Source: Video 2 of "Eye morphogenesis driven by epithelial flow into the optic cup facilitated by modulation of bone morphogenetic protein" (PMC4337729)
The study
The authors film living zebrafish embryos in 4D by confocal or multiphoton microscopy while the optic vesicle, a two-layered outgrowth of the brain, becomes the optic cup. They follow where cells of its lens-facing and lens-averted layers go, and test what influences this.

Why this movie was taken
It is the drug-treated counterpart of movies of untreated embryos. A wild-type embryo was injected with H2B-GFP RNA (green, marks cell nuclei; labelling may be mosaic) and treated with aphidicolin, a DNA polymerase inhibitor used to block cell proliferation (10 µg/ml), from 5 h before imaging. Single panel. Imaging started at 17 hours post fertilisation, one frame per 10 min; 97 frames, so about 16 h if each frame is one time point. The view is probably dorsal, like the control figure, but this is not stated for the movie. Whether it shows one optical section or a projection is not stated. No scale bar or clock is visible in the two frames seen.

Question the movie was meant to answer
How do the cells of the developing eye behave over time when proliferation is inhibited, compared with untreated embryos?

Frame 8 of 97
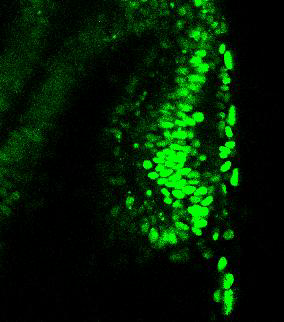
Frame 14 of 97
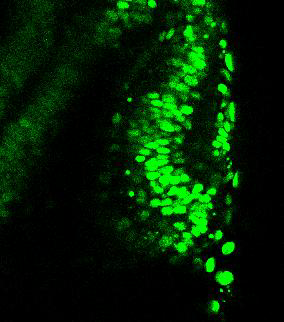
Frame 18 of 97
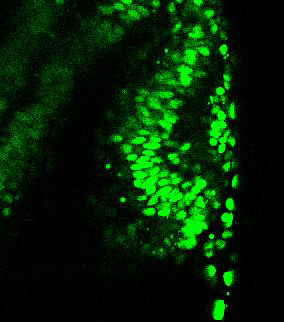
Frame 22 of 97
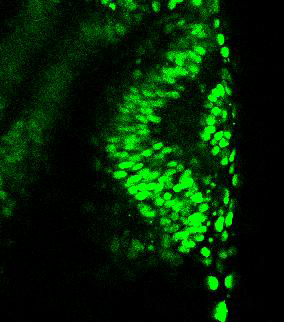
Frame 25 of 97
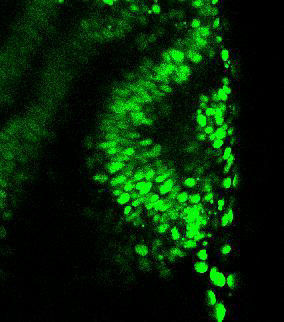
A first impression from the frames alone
Two-way cell flow at the periocular rim persists under the division inhibitor. Seen: outside the rim, sparse nuclei (one followed in frames 20-28, another in 47-54) move toward the tip, while lens-facing nuclei of the same arm move brainward at up to about half a nuclear length per 10 min. The tip is not emptied. No clear retinal division is seen. Inference: lens-averted cells still flow round the rim into the neural retina without new cells pushing from behind. Gaps: no nucleus is followed through the whole turn, and the block was not measured here.

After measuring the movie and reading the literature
Eye-cup rim cell flow continues under division block
In one zebrafish embryo treated with a drug that reduces cell division, nuclei on the inner face of the forming eye cup move toward the brain while sparse outer nuclei move toward the rear rim for part of the film, which fits the paper's own claim that this flow does not depend on division, but no nucleus was followed all the way round.

During eye formation in zebrafish, cells on the brain-facing side of the optic vesicle travel round the rim of the forming cup and join the neural retina. The first reader proposed that this two-way movement continues when division is blocked.

The film does not show the crossing itself: 0 of 19 long tracks in the posterior arm completes a turn. It is one embryo in one section, and no second treated film exists.

What is seen is two-way displacement, best early on. Inner nuclei go brainward in every window (8/8, 7/7, 7/7 and 9/9 tracks) at about 3-4 pixels per 10 minutes, a quarter to half a nuclear length. Outer nuclei go posteriorly in 2/2, 6/6, 5/6 and 12/13 tracks, and skinward in 2/2, 4/6 and 5/6 tracks up to frame 33, but only 3/13 in frames 31-43, when 5/13 go brainward. The reader's two named nuclei do move to the tip; the bright body just before the second one is a different, fragmenting object.

The ordinary rival is that the arm rotates as a block. Rotation is present. Rigid motion is rejected robustly in frames 15-23 and 31-43; frames 19-29 depend on the box chosen and 23-33 mostly do not reject it. Synthetic rotation gave no false shear. Bending is untested. The lens profile shrinks about fivefold by frame 50 and later recovers, so the section changes level and late tracks are weaker.

I saw no clear division figure in the treated arm in the frames inspected, while the sharper control shows several. The paper measured the block in other embryos: mitotic nuclei fall from 21 to 6 per central section. It is strong but incomplete.

In the control, the authors' tracks run round the same rim. The BMP4 film, where the paper reports arrested flow, shows no shear in 3 of 3 windows, but the test finds it in only 2 of 5 control windows, so I do not count it.

The paper states the conclusion, cites this movie for it and prints three of its frames with arrows. Later work found that the cup forms under a similar block and that rim cells migrate actively; a review says blocking division does not overtly disturb eye shaping.

I conclude, at about 75%, that this is rim flow under reduced division. Crossing and cause are inferred. It re-reads a published result, adding only rough speeds and counts, and merits a low score.

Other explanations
1. Rotation or bending of the cup arm without cell transfer: about 0.13. Rotation is present in all windows (vorticity -0.055 to -0.108 per frame). Pure rigid rotation is rejected robustly in 2 of 4 windows; 19-29 depends on the box and 23-33 mostly does not reject it. Non-rigid bending is not tested.
2. Section change making apparent motion: about 0.07 as the main cause. The lens profile shrinks and returns, which weakens frames after about 36. It does not readily give the smooth opposite motion in frames 15-23, when the lens-region signal is nearly stable.
3. Flow pushed by residual divisions: about 0.03. Residual mitoses are few (6 against 21) but not zero.
4. Outer nuclei are periocular mesenchyme or spreading pigment-epithelium cells: about 0.02 as the whole explanation, likely for some nuclei; no membrane or fate marker. It would explain the 5/13 late outer tracks moving brainward but not the inner flow.

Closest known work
Nearest: PMC4337729 (source, opened): same movie, same claim, plus a mitosis count. Left as new: only approximate two-face speeds and counts in the treated embryo.
PMC5380436, Sidhaye and Norden 2017 (opened): aphidicolin plus hydroxyurea; retinal cup forms with reduced mitoses, and rim cells migrate actively with lamellipodia. In the passages read, rim cells are not tracked under the division block.
PMC8530511, Moreno-Marmol 2021 (opened, passages): pigment epithelium flattens in virtual absence of proliferation; discusses rim involution; different tissue.
PMC4931046 (opened, passages): review; blocking proliferation in Xenopus and zebrafish does not overtly affect eye morphogenesis, citing Harris and Hartenstein 1991 and Kwan 2012.
PMC5742352 (opened, passages): review of rim flow.
Kwan et al. 2012 was not opened; known here only through these citations.

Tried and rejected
Complete-turn search: 0 of 19 long tracks; this fails to show crossing, but the tracker was not shown to follow a known turn, so it does not exclude one either. Dense optical flow kept only as qualitative, because it interpolates over dark areas and lens. Axis-fixed shear (uy+vx) found nothing in the control, where the arm lies oblique; replaced after the fact by a rotation-invariant measure, which detects control flow in 2 of 5 windows. BMP4 null therefore not used. Box and track-length checks weaken 19-29 and 23-33. The fragmenting object of frames 43-46 rejected as the 47-54 nucleus. Inner/outer dividing lines were set by hand. No p value is corrected for the number of windows. No claim of altered speed under drug.

